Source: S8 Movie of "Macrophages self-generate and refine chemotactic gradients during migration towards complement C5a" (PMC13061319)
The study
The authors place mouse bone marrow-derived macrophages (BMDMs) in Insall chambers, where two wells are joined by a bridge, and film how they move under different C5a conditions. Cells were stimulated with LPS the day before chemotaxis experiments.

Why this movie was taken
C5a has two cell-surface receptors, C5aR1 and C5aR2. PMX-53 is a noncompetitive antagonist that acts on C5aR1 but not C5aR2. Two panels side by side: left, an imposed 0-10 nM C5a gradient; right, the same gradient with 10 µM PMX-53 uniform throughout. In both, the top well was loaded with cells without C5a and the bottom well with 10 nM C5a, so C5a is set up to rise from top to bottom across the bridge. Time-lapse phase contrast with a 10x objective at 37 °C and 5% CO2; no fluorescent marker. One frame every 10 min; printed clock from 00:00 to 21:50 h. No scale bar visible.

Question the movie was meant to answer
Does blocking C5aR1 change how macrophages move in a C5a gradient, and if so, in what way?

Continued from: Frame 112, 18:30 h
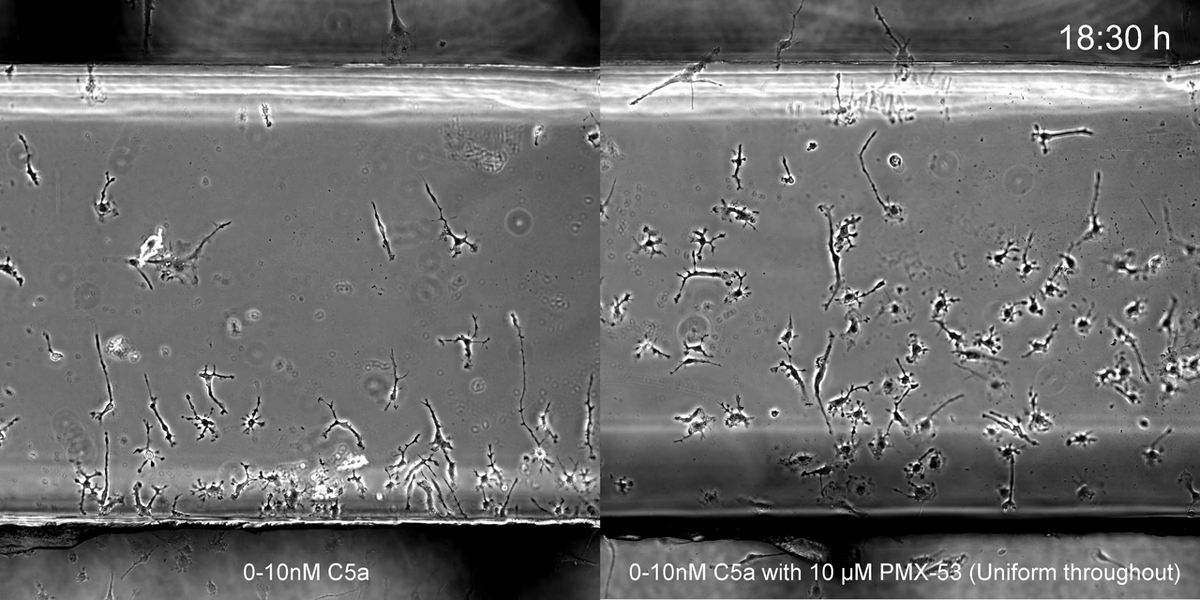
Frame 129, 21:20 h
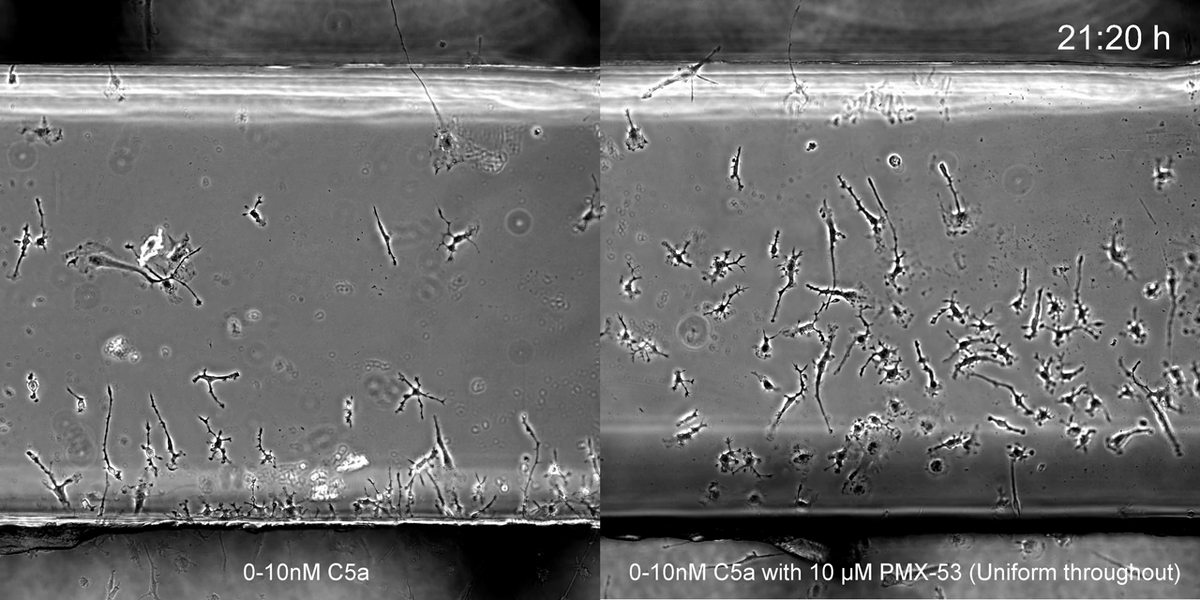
The macrophages in C5a alone remain gathered at the top of the gradient, now pressed into a thinner strip along the C5a well's margin, while arrivals behind them continue but slow. One newcomer from the C5a-free well enters the bridge by about 19:30, then nearly stops on debris with its long tail still in the well. Two others reach a bright particle already occupied by a broadly spread macrophage, linger there, then come out on its C5a-facing side by about 21:20. Adhesion, contact or sampling of the particle can probably delay steered cells without cancelling their direction. The earlier long tail gives way in a jerk by 18:50, pauses, then shortens steadily from about 19:30, suggesting its rear anchorage yields in stages.

With PMX-53, one spindle lying across the gradient turns along it and moves toward C5a into the mid-bridge group, and newcomers travel inward with tails behind. Cells are sparse near the C5a-free edge, densest from mid-bridge onward, and a few more now occupy the strip beside the C5a well. Incomplete block or C5aR1-independent guidance could drive this slow shift; spreading from the loaded well may add newcomers but would not by itself empty the ground behind. Still, no dense C5a-well crowd forms, so C5aR1 appears necessary for prompt, strong collective steering, not motility.

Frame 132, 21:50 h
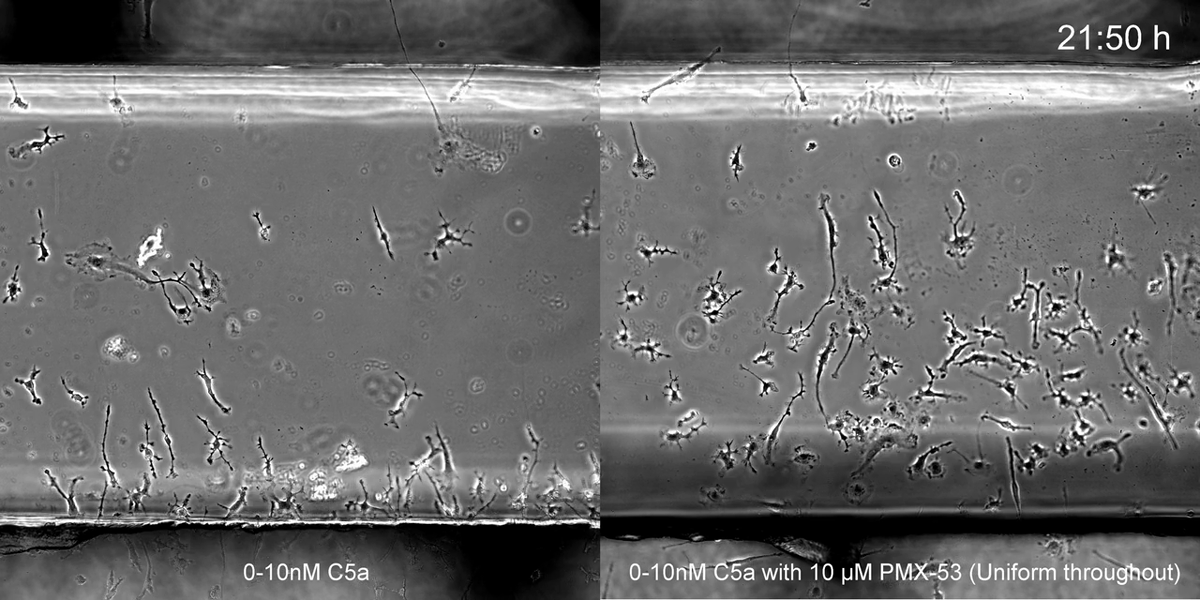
The macrophages in C5a alone are still being steered as the recording ends, even though most have already collected along the C5a well. Behind them, a three-armed cell drops its competing arms within about 10 min and becomes a spindle along the gradient, while a stellate neighbour lengthens obliquely and edges toward the well. Both changes fit C5aR1-biased selection of one front. Another cell reaches the bright particle near the margin, and a new one crosses from the C5a-free well.

With PMX-53, some cells nearest the C5a-free edge also move inward trailing tails, but in the mid-bridge crowd one spindle spreads arms across the gradient and a long-tailed cell makes almost no net progress. Actin-driven protrusion and rear retraction therefore work to the end, and the group lying mostly from mid-bridge onward shows that some guidance probably survived. Its late, loose advance and the lack of a crowd at the C5a well support C5aR1 as necessary for prompt, compact chemotaxis but not for motility. Incomplete block and guidance without C5aR1 remain possible for the residual drift; local C5a depletion by the cells is the likely but unimaged explanation for the band in C5a alone.

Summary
Macrophages move by actin-driven protrusion at a favoured front and contractile release at the rear; a C5a gradient can bias which front wins. From 00:00 to 02:30, macrophages in both conditions branched, elongated and made short runs without collective advance. With C5a alone, cells near the C5a-free edge began moving together by 04:40 and advanced as a band by 07:30, leaving sparse ground behind. The band passed mid-bridge by 10:20, massed near the C5a well by 11:50, and some cells probably entered that well by 14:40. Most remaining cells stayed along that margin to 21:50, while latecomers kept arriving and re-selecting C5a-facing fronts. Local C5a removal could carry a steep gradient with the band, but ligand was not imaged. With PMX-53, macrophages kept protruding, polarising and travelling, with only a weak bias toward C5a and no density shift through 11:50. Then, about seven hours later than in C5a alone, cells left the C5a-free edge as a much looser group, clearing ground behind them and lying mostly from mid-bridge onward by 21:50.

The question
Yes: blocking C5aR1 delays, slows and loosens directed migration while leaving motility. The movie answers this clearly at the population level. Starting distributions are similar at 00:00; at 10:20 a band with cleared ground behind it exists only in C5a alone, and at 16:10 only that population crowds the C5a well. From 04:40 to 07:30, cells moved toward the well at about 4% of the bridge per hour in C5a alone but 2% with PMX-53. Steering is not abolished: from 11:50 the PMX-53 group also advanced and cleared ground behind it. The movie cannot say whether this reflects incomplete block, another cue or C5aR2. One field per condition, no PMX-53 control without C5a, and cells lost from tracking in crowds limit the comparison.

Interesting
1. The macrophages travel as a band with few left behind (07:30–11:50), suggesting that they steepen their own gradient by removing C5a. Moderate to good confidence: in another movie of this study, a band also crosses the bridge from uniform 10 nM C5a, and depletion waves are known in other cells (PMC4794234). Which receptor removes it is open; in other cells human C5aR2 takes up and degrades C5a faster than C5aR1 (PMC2697321). Test: image labelled C5a with C5aR1- and C5aR2-deficient cells.

2. PMX-53-treated macrophages form a late, loose counterpart of the band (11:50–21:50). The shift is fairly certain, its cause is not. Spreading from the loaded well fits poorly, because in the study's no-C5a control spreading cells stay densest at the edge. Test: PMX-53 without C5a, a dose series, fresh antagonist midway, and C5aR1-knockout cells.

3. Some macrophages in C5a alone outrun their rear: one thin tail lengthens markedly between 11:50 and 14:40, holds, then shortens stepwise after 16:10. Slow integrin release could be limiting migration, rather than lost direction. Moderate confidence, because a neighbour touched the tail just before it released. Test: sparse membrane and adhesion labels, lower adhesiveness, and mild ROCK or myosin inhibition.

